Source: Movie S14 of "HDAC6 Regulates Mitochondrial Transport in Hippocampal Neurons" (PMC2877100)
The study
The authors film fluorescently labelled mitochondria in axons of cultured hippocampal neurons (rat cultures are named in the methods) and test whether drugs acting on the tubulin deacetylase HDAC6 or on the Akt-GSK3β signalling pathway affect their movement.

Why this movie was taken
It belongs to a set of three of the same treatment (one hour before, first hour after, second hour after adding SB216763, a GSK3β inhibitor). This is the first hour after addition. Mitochondria carry MitoTurboRFP, delivered by lentivirus, and appear red on black. Single panel, live wide-field fluorescence, 63× oil objective, 37°C. One frame every 10 s, 360 frames; the printed clock runs from 00:00:00 to 00:59:49. No scale bar is visible and no scale is given. A thin blue line is drawn over the image; the paper does not explain it, but it may be the path used to make a kymograph.

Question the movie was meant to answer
How do mitochondria in the axon behave during the first hour after SB216763 is added, in number moving and in speed, compared with the hour before?

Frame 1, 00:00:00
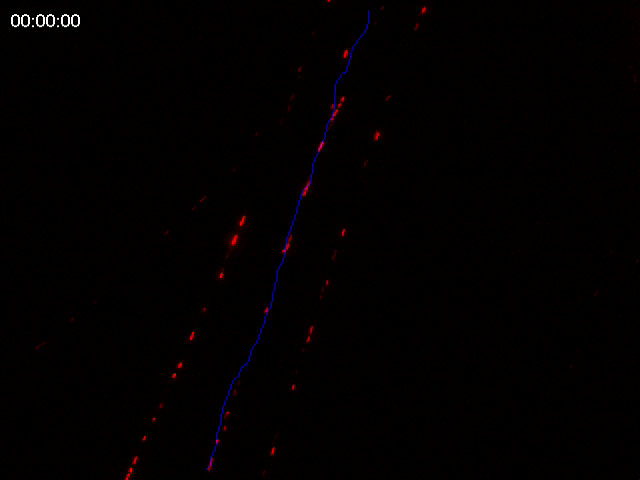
Several axons run side by side here, and each carries its mitochondria as a single file of short, separate rods. MitoTurboRFP labels only these organelles, so the axon membrane and microtubule tracks are invisible and each axon is known from its row of mitochondria. Most rods lie lengthwise along the axon, as expected for organelles confined in a thin process and lying along microtubules. Gaps of many mitochondrial lengths separate some of them, while others sit in small clusters.

From other work, kinesin-1, linked through Miro and TRAK adaptors, carries mitochondria toward the axon tip, and dynein carries them back. Many mitochondria stay docked, partly through syntaphilin, supplying ATP and buffering calcium locally. GSK3β can phosphorylate motor components and microtubule-associated proteins, so inhibiting it with SB216763 could change how many mitochondria move, how fast they go, or how long they pause.

At the start of what is labelled the first hour in the drug, the mitochondria look discrete and distributed along the axons, with no sign of gross swelling. One frame cannot separate docked mitochondria from moving ones. No cell body or growth cone is in view, so outward and inward directions are also unknown. Any drug effect must be judged against the hour before.

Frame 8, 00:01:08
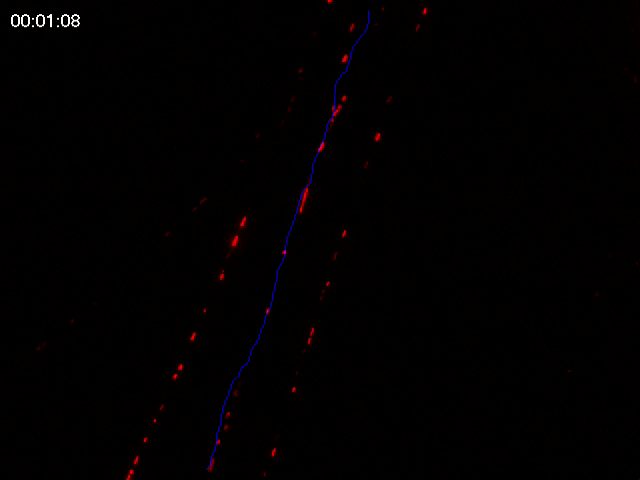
A few mitochondria in the middle axon are under active transport, while most along all the axons stay where they were, probably docked. One rod leaves a stationary mitochondrion, lingers part-way, then covers most of the gap in about 20 s and ends against the neighbour about four or five rod lengths away. A second, shorter mitochondrion makes a brief excursion from that neighbour into the same gap. The two cross or overlap, so I cannot say which is which at every step.

Such stop-and-go travel fits motors attaching and letting go along microtubules, since diffusion would not carry a whole organelle this far so directly. The long rod now seen there is probably two or more mitochondria lined up; fusion would need proof that their contents mix.

Another mitochondrion enters at the upper end of the axon, heading the opposite way, so traffic runs in both directions, probably by kinesin one way and dynein the other. One minute cannot show a drug effect.

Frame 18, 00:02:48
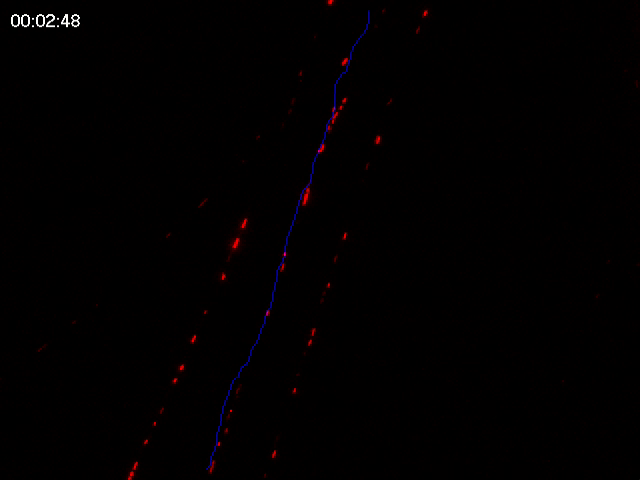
Motors are now carrying at least three mitochondria the same way along the middle axon, down from its upper end, while nearly all the others stay docked. The mitochondrion that had just entered passes a docked rod, then a cluster and the next docked rod, covering more than ten rod lengths in about 80 s. It then seems to reach the long rod, where overlap hides it. A second one enters behind it and repeats the route, clearing the cluster by 00:02:48.

Meanwhile a short mitochondrion separates from the lower end of the long rod by 00:02:18 and passes a docked neighbour 30 s later. This supports the idea that the rod was several mitochondria lined up, although a fission event could look the same.

Moving organelles slip past docked ones, so anchoring does not block the axon, probably because several microtubules offer parallel tracks. The shared direction suggests one motor type dominates for now, but which one is unknown. Without the earlier hour, this cannot be credited to GSK3β inhibition.

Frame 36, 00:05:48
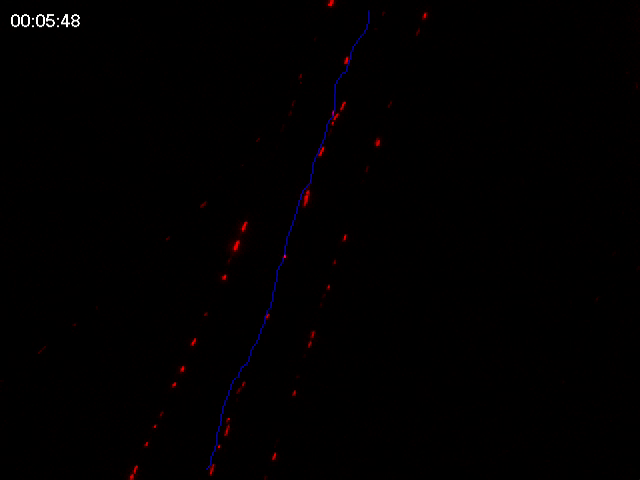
Motors are sending a convoy of three mitochondria down the middle axon, while the docked mitochondria there and in the neighbouring axons hold their places. The leader passes the next docked rod, slows just beyond it around 00:03:18 to 00:03:48, then moves on. A second emerges below the long rod at 00:03:18, and a third at 00:03:48. By 00:05:48 all three have reached the lower group, where overlap blurs their identities.

This refines the earlier note: the two entrants probably did not stop at the long rod but passed it, since the timing of the second and third fits their arrival.

The third covers roughly seven rod lengths in its first 30 s and about four in each of the next two, without reversing. The changing pace probably reflects varying motor engagement or crowding near docked organelles. The lower group now includes a more prominent rod, so a traveller may have paused there, but docking is unproven. A convoy this brief could be chance and says little about GSK3β.

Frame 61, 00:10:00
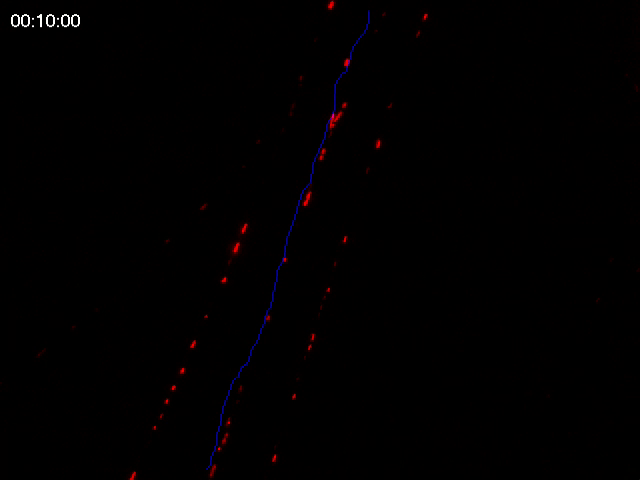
Bright traffic in the middle axon falls quiet after the convoy, but transport does not stop. One small, faint mitochondrion runs from the upper end to just above the lower group between about 00:06:38 and 00:09:08, at some fifteen rod lengths a minute, faster than the convoy and without an obvious pause.

In the neighbouring axon with the brighter rods, a mitochondrion makes one run and stops. It sets off at about 00:06:18, travels toward the upper end past two docked neighbours, covers about five rod lengths, is parked by 00:07:18 and is still there at 00:10:00. Its motor has probably disengaged or an anchor has caught it. Its heading is opposite to the convoy's, but polarity is unknown in both axons.

In the middle axon, a bright mitochondrion enters from the upper end at about 00:09:18. An extra rod lies beside the upper cluster by 00:10:00, probably this organelle, more than ten rod lengths on. The docked rod just below has meanwhile resolved into two spots, through fission or the separation of overlapping organelles.

In the lower group, the prominent rod lingered for over a minute before weakening and shifting, so a pause fits better than stable docking. Such bursts and lulls make short counts a poor measure of GSK3β inhibition.

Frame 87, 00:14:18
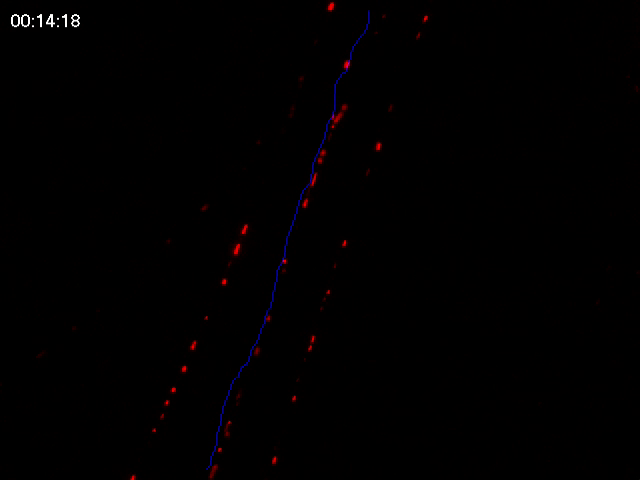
Motors carry another single mitochondrion down the middle axon. The extra rod by the upper cluster was passing rather than docking: it reaches the long rod by 00:10:38, the next-but-one docked mitochondrion by 00:11:30 and the lower group by 00:12:08. That is over twenty rod lengths in about two minutes at a nearly even pace, so one organelle on steadily engaged motors fits best.

The long rod comes apart as the traveller passes. By 00:11:30 one piece sits about two rod lengths nearer the upper end and stays there, leaving a shorter rod behind. Fission, or separation of abutting mitochondria, could explain this; the timing may be coincidence.

A dim mitochondrion comes out of the lower group within about 20 s of the traveller's arrival. It heads toward the upper end, covers some five rod lengths by 00:13:00, then stalls. It may have been released from the group, or be all or part of the traveller turning back, since overlap hides the exchange. A smaller, faint mitochondrion enters from the upper end at about 00:12:28 and runs down past the long rod to beyond the next docked one by 00:14:18, at about fourteen rod lengths a minute.

Most others stay docked, including the neighbouring axon's earlier runner. Docked organelles can thus shift their stations, but no GSK3β effect can be inferred yet.

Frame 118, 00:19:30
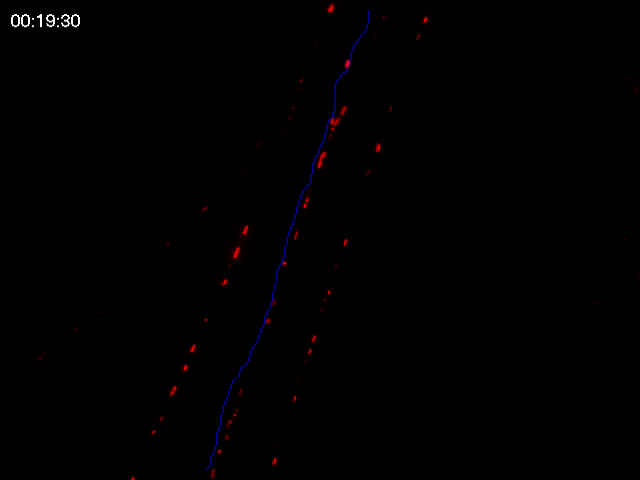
Traffic in the middle axon now runs mostly toward the upper end, against the earlier convoy. The dim mitochondrion that had stalled above the lower group restarts after 00:15:08. It is past the next docked neighbour by 00:16:08, pauses beside another at 00:16:30 to 00:17:08, reaches beyond it by 00:17:48, then slips back slightly and parks. That is roughly five or six rod lengths a minute including the pause, so the stall was a pause, not stable docking. A small, faint mitochondrion leaves the lower group at about 00:17:18 and covers over twenty rod lengths upward in 50 s, far faster. Another crosses the other way: it enters from the upper end around 00:18:00 and is just above the fifth station by 00:19:30. Dynein and kinesin probably drive the two directions, but which is which remains unknown.

The piece that split from the long rod leaves its new station soon after 00:16:08, as the two spots just above it become one longer, brighter rod. It probably moved up to join them; contact and fusion look alike here. In the neighbouring axon, the earlier runner ends a stay of about ten minutes and closes a short gap to its neighbour by 00:17:18.

Most mitochondria stay docked, and no drug effect can be separated from ordinary variation.

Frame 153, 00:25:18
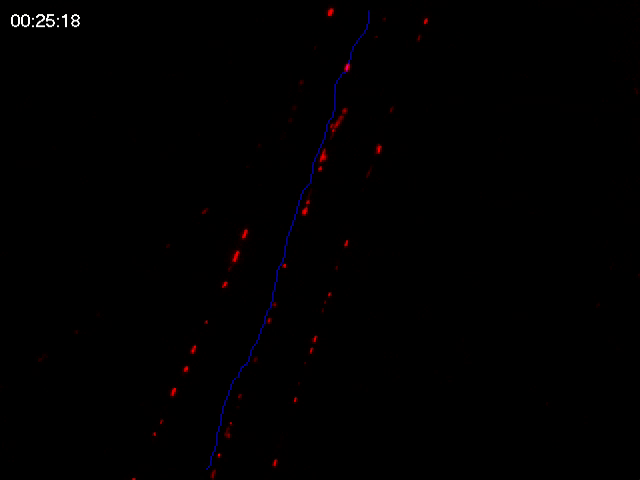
Motors move mitochondria both ways along the middle axon, some in short hops and some in longer runs. A rod that had held its place for about six minutes leaves at about 00:23:38 and joins the pair about three rod lengths above it by 00:24:00, so several minutes of rest need not mean stable docking.

Farther down, the small spot beside a docked neighbour at 00:19:30 was the downward traveller, which goes on to the lower group by about 00:20:30. Two small mitochondria then rise from that group after about 00:21:18. One parks just above the docked neighbour by 00:22:48 and stays; the other is lost beside it. Near 00:24:00 two faint mitochondria cross between stations: one rises to the pair by 00:25:08, while the other, descending from the upper cluster since about 00:22:18, is the organelle in the lower gap at 00:25:18. Opposite traffic thus shares one thin axon.

The brighter rod below the upper cluster separates again, with its larger part changing from lower to upper. This favours touching or sliding organelles over lasting fusion, although fission remains possible.

One mitochondrion pauses below the topmost docked one around 00:20:30, then leaves upward. In the sparser flanking axon, a faint one enters at about 00:23:30 and runs down. The brighter axon barely changes. Such mixed traffic alone cannot reveal a GSK3β effect.

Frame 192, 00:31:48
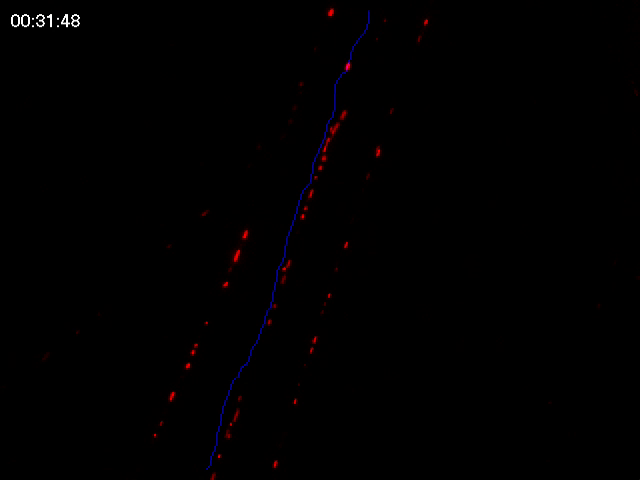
Motors in the middle axon renew travel toward the upper end, turning short hops into a run, after two downward passages. The mitochondrion in the lower gap continues down into the lower group by about 00:26:00. A faint one enters from the upper end at about 00:26:18 and reaches the lower gap by 00:29:00, at some fourteen rod lengths a minute.

A bright rod gathers at the upper edge of the lower group, and from about 00:29:30 mitochondria leave it upward. By 00:30:38 they are strung through the gap and the docked pair above has brightened. By 00:31:48 two rods flank the next docked mitochondrion, having come some twelve rod lengths at about eight a minute. At least two travellers took part, though they overlap in places. Another rod now lies just above the lower group, perhaps following.

Nearer the upper end, the thick rod below the upper cluster opens into a chain of small mitochondria, with extra ones below it. Sliding apart, fission and new arrivals could all contribute.

In the sparser axon, a dim, elongated body creeps steadily upward at two or three rod lengths a minute, probably a faint mitochondrion. In the axon with the brighter rods, one mitochondrion resolves into two by 00:27:30 and stays so, through fission or separation. Most others remain docked. This burst, like the earlier convoy, cannot by itself be credited to GSK3β inhibition.

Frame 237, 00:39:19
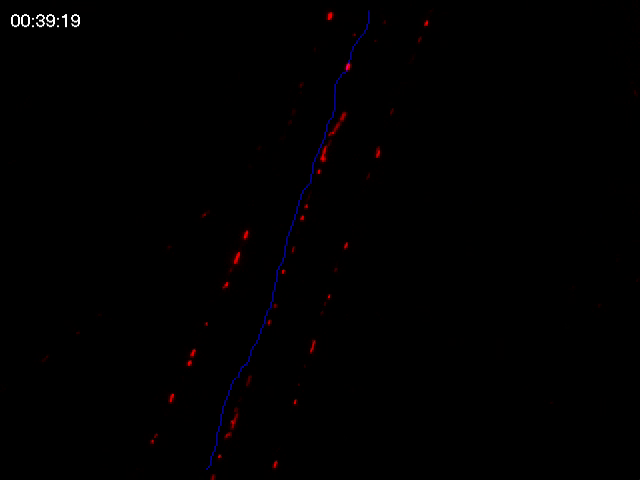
Motors keep working the middle axon in both directions, and one mitochondrion clearly reverses. The rod just above the lower group rises into the gap by 00:32:28, hovers there for some 40 s, then descends into the group by about 00:35:00, which brightens. Its near-continuous path makes this an out-and-back trip rather than two organelles. Opposing motors probably took over in turn; from other work, TRAK adaptors can exclude kinesin during dynein-driven movement, which avoids a tug-of-war (PMC10011603).

The two rods flanking a docked mitochondrion have left it by 00:33:00, moving up to the pair above. Two more mitochondria leave through the upper end by about 00:34:30.

Later, opposite travellers cross. A small mitochondrion leaves the lower group at about 00:37:00, pauses near the docked station above and is rising past the next one at 00:39:19. A brighter one enters from the upper end at about 00:37:30 and is in the lower gap by 00:39:19, at some twenty rod lengths a minute, the fastest bright run so far.

Below the upper cluster, the chain has regrouped into fewer, brighter rods by 00:33:00, so the earlier spread was at least partly sliding. In the sparser axon the dim body creeps on to the upper end. In each flanking axon, two close neighbours come together by 00:39:19, through contact or fusion. Most mitochondria remain docked, and no GSK3β effect is separable yet.

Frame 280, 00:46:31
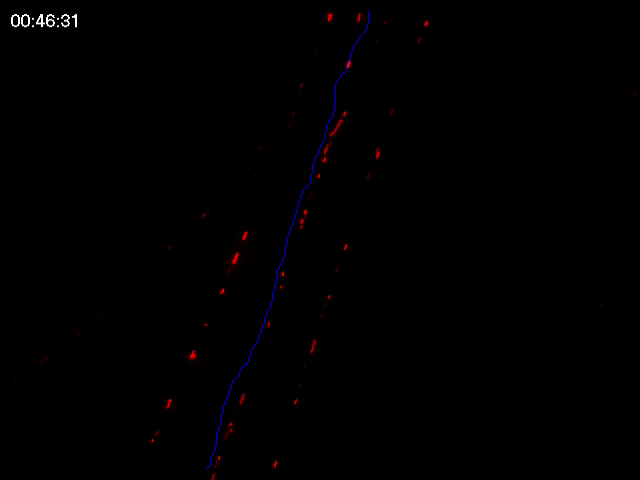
Motors in the middle axon shuttle mitochondria in and out of the lower group, while other traffic passes through. The fast downward traveller in the lower gap slides into the group by about 00:39:48. A small mitochondrion leaves the group upward at about 00:40:28, crosses the gap in under a minute and stops beside the small one already resting above the next docked station. A rod then moves out into the gap by 00:42:38, jitters back and forth for over a minute and slides back by 00:45:19, when the group brightens again. Another starts out by 00:46:31. The steps are small and continuous, which strengthens the out-and-back reading. The gap may be a place where neither motor type keeps hold for long.

The two resting above the docked station leave together at about 00:44:18. One shifts in a single step to just below the next station up and stays there; the other continues past that station and joins the pair above by about 00:45:38. Rest of twenty minutes, as the first had, is therefore still not permanent docking.

A mitochondrion exits through the upper end by about 00:41:38, and another enters there from 00:46:18, heading down. In the neighbouring axon with brighter rods, two close mitochondria draw together into one compact body, through contact or fusion. Most others remain docked, and no GSK3β effect is separable.

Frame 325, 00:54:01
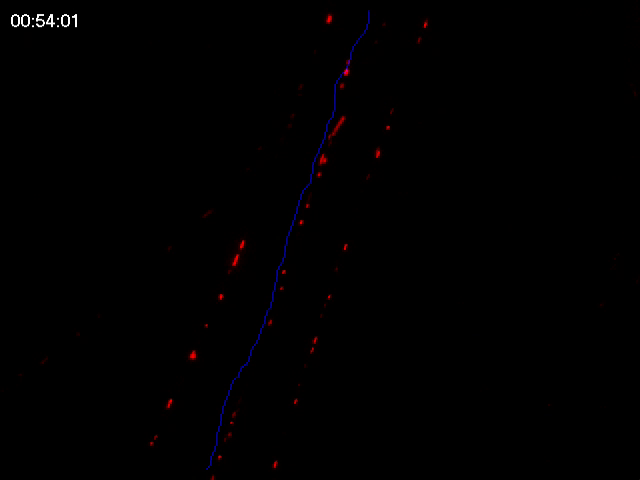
Motors renew downward traffic in the middle axon and, for the first time with a bright organelle, in the sparser flanking axon. In the middle axon, the new entrant passes the topmost docked mitochondrion by 00:47:39, the pair by about 00:49:19, the next stations by 00:50:30 and reaches the lower group by about 00:52:00. Its path is nearly continuous, so one organelle crossed the axon in under six minutes, slower than earlier runs. In the lower gap, the rod that had come out of the group hovers until 00:47:40 and returns. A rod then emerges below and reaches the axon's lower edge by about 00:50:18, so this sortie probably ended in downward travel, though overlap in the group hides the handover.

Another entrant descends from 00:50:19 at only three or four rod lengths a minute. Near the topmost docked organelle it meets a mitochondrion that has come up from the cluster. By 00:54:01 one lies just above that station and one just below, so they probably crossed, although both turning back would look the same.

In the sparser axon, a mitochondrion enters by 00:50:19, meets docked neighbours by 00:51:31 and continues past them through 00:54:01, its pace changing on the way. One rod that had formed from two neighbours reopens there, favouring contact over lasting fusion. In the brighter axon, a bright mitochondrion shifts by up to a rod length toward its neighbour near 00:48:30.

Most mitochondria remain docked. Renewed traffic late in the hour resembles earlier bursts, so a GSK3β effect remains unproven.

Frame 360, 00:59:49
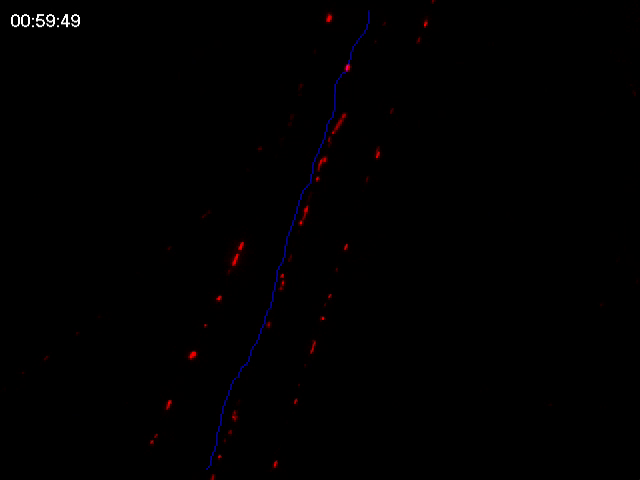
Motors carry the sparser axon's traveller onward in clear stop-and-go steps. It moves roughly seven rod lengths down by 00:55:01 and reaches the next docked mitochondrion by 00:56:01, which stays brighter through 00:57:01. A spot then appears above the lower docked pair by 00:57:49 and seems to join it by 00:58:49. By 00:59:49 one lies back above the pair, through reversal or a different organelle's movement. Another appears at that axon's upper end.

In the middle axon, traffic runs both ways at once. A bright mitochondrion leaves the lower group at about 00:54:50, reaches the pair below the thick rod by 00:56:40 at some thirteen rod lengths a minute, slows there, and is above the upper cluster by about 00:58:18. Meanwhile the earlier entrant leaves the topmost docked organelle and descends slowly: it is the spot between two stations at 00:57:49 and joins the lower of them by 00:58:00. A faint, fast mitochondrion crosses downward between 00:54:10 and 00:56:20. The one resting just above the topmost station moves off toward the upper end. A new entrant at about 00:58:40 has run down past the rods below the upper cluster by 00:59:39.

The brighter axon's mitochondria hold their stations. The hour ends with active transport beside a mostly stationary population; whether GSK3β inhibition changed the number moving or their speed requires the preceding hour.

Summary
Motors move a minority of mitochondria along these axons, while most stay docked, probably held by anchors. MitoTurboRFP shows only the organelles; from other work, kinesin-1 and dynein pull in opposite directions along microtubules. The middle axon does most of the transport. Three mitochondria descended it in a convoy around 00:01 to 00:06, and a single bright one covered over twenty rod lengths in about two minutes, ending near 00:12. After that, bright travellers moved mostly toward the upper end until about 00:32, rods shuttled in and out of the lower group (about 00:32 to 00:48), and both directions were active until 00:59:49. Throughout, small, faint mitochondria also crossed most of the axon, often faster than the bright ones, including during apparent lulls. The sparser flanking axon carried a bright stop-and-go traveller only after about 00:50, besides a faint fast one (from about 00:23) and a dim slow one (about 00:25 to 00:40). Mitochondria passed docked ones without being blocked, paused beside them, and joined or separated from them. In the brighter axon, one made a run of about five rod lengths (00:06 to 00:07) and a few others shifted by about a rod length. No gross swelling or collapse of the mitochondrial rows appeared.

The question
The movie answers partly: it describes transport but cannot by itself show a change. Through the lower gap of the middle axon, roughly fifteen mitochondria passed downward and ten upward in the hour. Downward runs ranged from three or four rod lengths a minute (after 00:50) to about twenty (00:37:30 to 00:39:19); upward runs ranged from about five to about thirteen in bright organelles, with at least one faint one faster still (00:17:18). Activity came in bursts, with no obvious steady rise or fall.

The companion films show the same axons, but their order is doubtful. The docked pattern of this film grows more like the start of the film labelled "before" as this hour proceeds, and the end of that film almost matches the start of the "second hour". This film was therefore probably recorded before the one labelled "before", so the labels may be exchanged. In comparable stretches free of docked organelles, a traveller is present in about a third of frames here, about a quarter in the film labelled "before" and about a third in the second hour. Speed ranges in this film and the film labelled "before" overlap. Brightness scaling differs, there is no vehicle control, and one axon dominates. The sign of any change depends on the labels, so I draw no conclusion about GSK3β. If the drug was present here, it did not abolish transport. Other work found that lowering GSK3β activity made mitochondria pause more (PMC3215736). Settling this needs the acquisition times, many axons, calibrated kymographs and vehicle controls.

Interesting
First, neighbouring axons differ strongly in traffic despite sharing the medium. They may differ in maturity, electrical activity or motor supply. I am confident of the difference here, but not of its cause. Calcium imaging with transport tracking, followed by staining for axonal maturity, could test this.

Second, travellers often pause beside docked mitochondria, and out-and-back trips recur at the lower group. At 00:31:30 to 00:35:00 and 00:42:38 to 00:45:19 the rods move out, hover and return along nearly continuous paths, so reversal by single organelles is fairly sure. These sites may be synapses or places with altered microtubules. Photoactivating single mitochondria alongside a synaptic marker would test this.

Third, several mitochondria join into one longer body and later separate, as near the upper cluster (00:17:00 to 00:39:19). Touching or brief fusion could explain this, the latter allowing content exchange. I am sure of the regrouping and unsure of fusion. Matrix photoactivatable GFP would show whether contents mix.

